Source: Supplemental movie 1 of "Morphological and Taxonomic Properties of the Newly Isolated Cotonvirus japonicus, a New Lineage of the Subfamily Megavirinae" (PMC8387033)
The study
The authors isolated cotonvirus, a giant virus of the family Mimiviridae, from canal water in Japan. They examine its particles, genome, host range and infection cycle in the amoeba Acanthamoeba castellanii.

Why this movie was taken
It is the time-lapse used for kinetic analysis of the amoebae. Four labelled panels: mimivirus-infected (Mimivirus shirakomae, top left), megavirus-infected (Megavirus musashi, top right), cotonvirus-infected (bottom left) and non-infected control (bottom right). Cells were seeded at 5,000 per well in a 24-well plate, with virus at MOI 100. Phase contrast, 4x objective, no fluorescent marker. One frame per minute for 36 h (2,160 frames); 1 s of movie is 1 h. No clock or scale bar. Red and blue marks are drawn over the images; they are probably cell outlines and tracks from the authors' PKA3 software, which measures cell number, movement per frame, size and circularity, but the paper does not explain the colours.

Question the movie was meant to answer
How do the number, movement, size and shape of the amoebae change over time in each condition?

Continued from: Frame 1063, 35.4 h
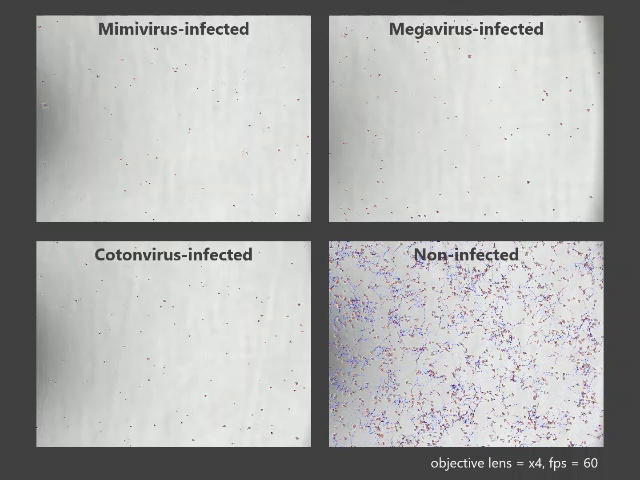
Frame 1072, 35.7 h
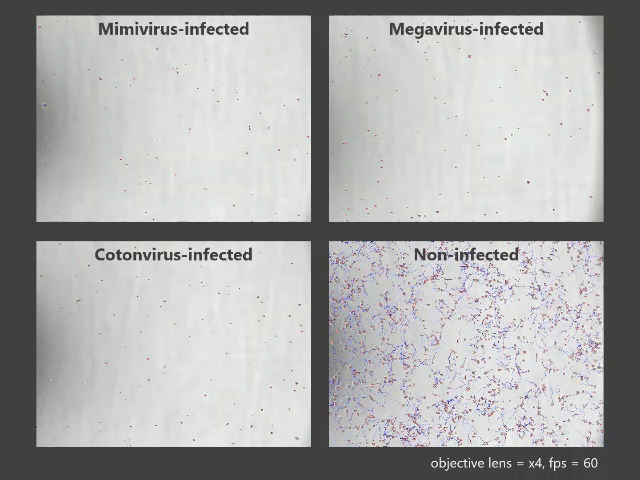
The uninfected amoebae are still crawling and exchanging neighbours close to the end of the recording. The left-hand group loosens, and the cluster right of the middle spreads out by about 35.6 h, while an open patch widens near the middle by 35.7 h. The group toward the bottom outlasts the interval, but it shifts sideways by several cell widths as it does so. Long tracks still run through it, so its members have not encysted; steady exchange of moving cells could hold it together, and a fixed food patch fits the sideways shift less well. Cell number does not clearly change over 20 minutes.

The infected populations remain arrested, with most bodies in place and no long tracks. In the mimivirus well, the slowly creeping dark body right of the middle is stretched at 35.7 h and has moved only slightly. A barely motile survivor or a turning, loosely held remnant could both look like this, and neither is recovered crawling.

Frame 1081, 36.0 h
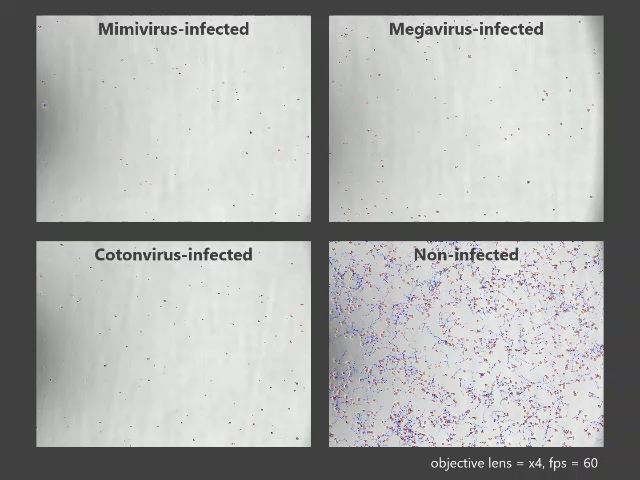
The uninfected amoebae end the recording still crawling and regrouping, so 36 h of growth and crowding have not stopped them or driven mass encystment. The open area near the middle persists but is crossed by a few tracked cells, and a small knot at the right edge, tight at about 35.8 to 35.9 h, is looser by 36.0 h. The group toward the bottom tightens to about twice the field's mean density, no more than the densest patches of the preceding hours. It has persisted since about 35.1 h but wandered several cell widths, which fits exchange of moving members better than a fixed local cue, though slowing at contact remains possible.

The infected populations remain arrested, most bodies in place, with no recovery or late burst of lysis. In the mimivirus well, the creeping dark body looks compact again, still moving far more slowly than an uninfected cell. Over the whole movie, all three viruses blocked crawling and net population growth. Cotonvirus-infected cells stopped crawling about 7 h later than the others, although their number had stopped rising by about 5 h, and they thinned slowly to the end. The movie cannot show whether cotonvirus replication or release was also slower.

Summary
Acanthamoeba crawls by actin-driven protrusion and multiplies by fission. Giant viruses enter by phagocytosis and, in other work, replicate in cytoplasmic factories that are too small to see here. Amoebae crawled in all four wells at 2 h and 6.5 h, so early infection spared motility. Mimivirus and megavirus then stopped their hosts almost together, both half done by about 8 h; mimivirus finished by about 9.5 h, while megavirus left stragglers until about 12 h. Cotonvirus-infected cells crawled widely until about 13.3 h, were half stopped by about 14.5 h, mostly still by 20 h, and had essentially stopped by 29 h. Yet their number levelled off by about 5 h, so division was probably blocked long before crawling. Diversion of host gene expression probably disrupts actin turnover and adhesion, but the movie cannot show the mechanism. Arrested bodies persisted for hours, then thinned, shrank and faded gradually, from about 13 h with mimivirus, 21 h with megavirus and 20 h with cotonvirus. No synchronous burst of lysis appeared. The uninfected amoebae multiplied severalfold and crawled to 36 h, so neither culture age nor imaging explains the arrest.

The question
The movie answers it partly. Movement is clear: crawling fails at about 8 h with mimivirus and megavirus and at about 14.5 h with cotonvirus, while almost no control cell stays in place for 20 minutes at any later time. Number is clear in broad terms. The control rises about sevenfold by count, doubling in roughly 8 h early and more slowly late, though overlapping cells are missed. Cotonvirus-infected cells rise about one and a half times by 5 h, then stay flat; the other two show no lasting gain. From their level around 11 to 12 h, about half the mimivirus-infected, a quarter of the megavirus-infected and two fifths of the cotonvirus-infected bodies are gone or too faint to count by the end. Size is weaker: infected bodies look about a third smaller by the end, while control cells do not shrink. Shape is not resolved: bodies darken as they stop, which fits rounding, but 4x cannot establish circularity. The software measurements are needed for both.

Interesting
1. Cotonvirus-infected cells stopped over many hours despite MOI 100, and stopped multiplying hours before they stopped crawling. Uptake or replication pace may vary between cells, or effective infection may have been lower than intended. The spread and the gap are fairly certain, their cause is not. Single-cell imaging of labelled virions and factories, with division scored at higher magnification, could separate these.

2. Arrested bodies remained long after crawling stopped, and from about 15 h many in the mimivirus and megavirus wells crept slowly toward the same side while neighbours stayed fixed. Motility may fail well before lysis, with adhesion weakening in between. Slow lysis has precedent: with another mimivirus (APMV, MOI 10), half the amoebae lysed only by about 30 h (PMC11285858). The shared drift is clear, loss of adhesion is a guess. A membrane-integrity dye, released-virus titres and gentle flow could test when cells die, release virus and detach.

3. Uninfected amoebae formed gatherings whose pattern was largely erased within about 20 to 30 minutes, and their patchiness was not clearly stronger than random scatter, although merged cells limit that test. One group near the bottom lasted from about 35.1 h to the end but wandered as it did so. Chance contact may suffice, while brief adhesion or patchy food remain possible. Tracks could be compared with random-walk simulations, and with cultures given uniform or patterned food.

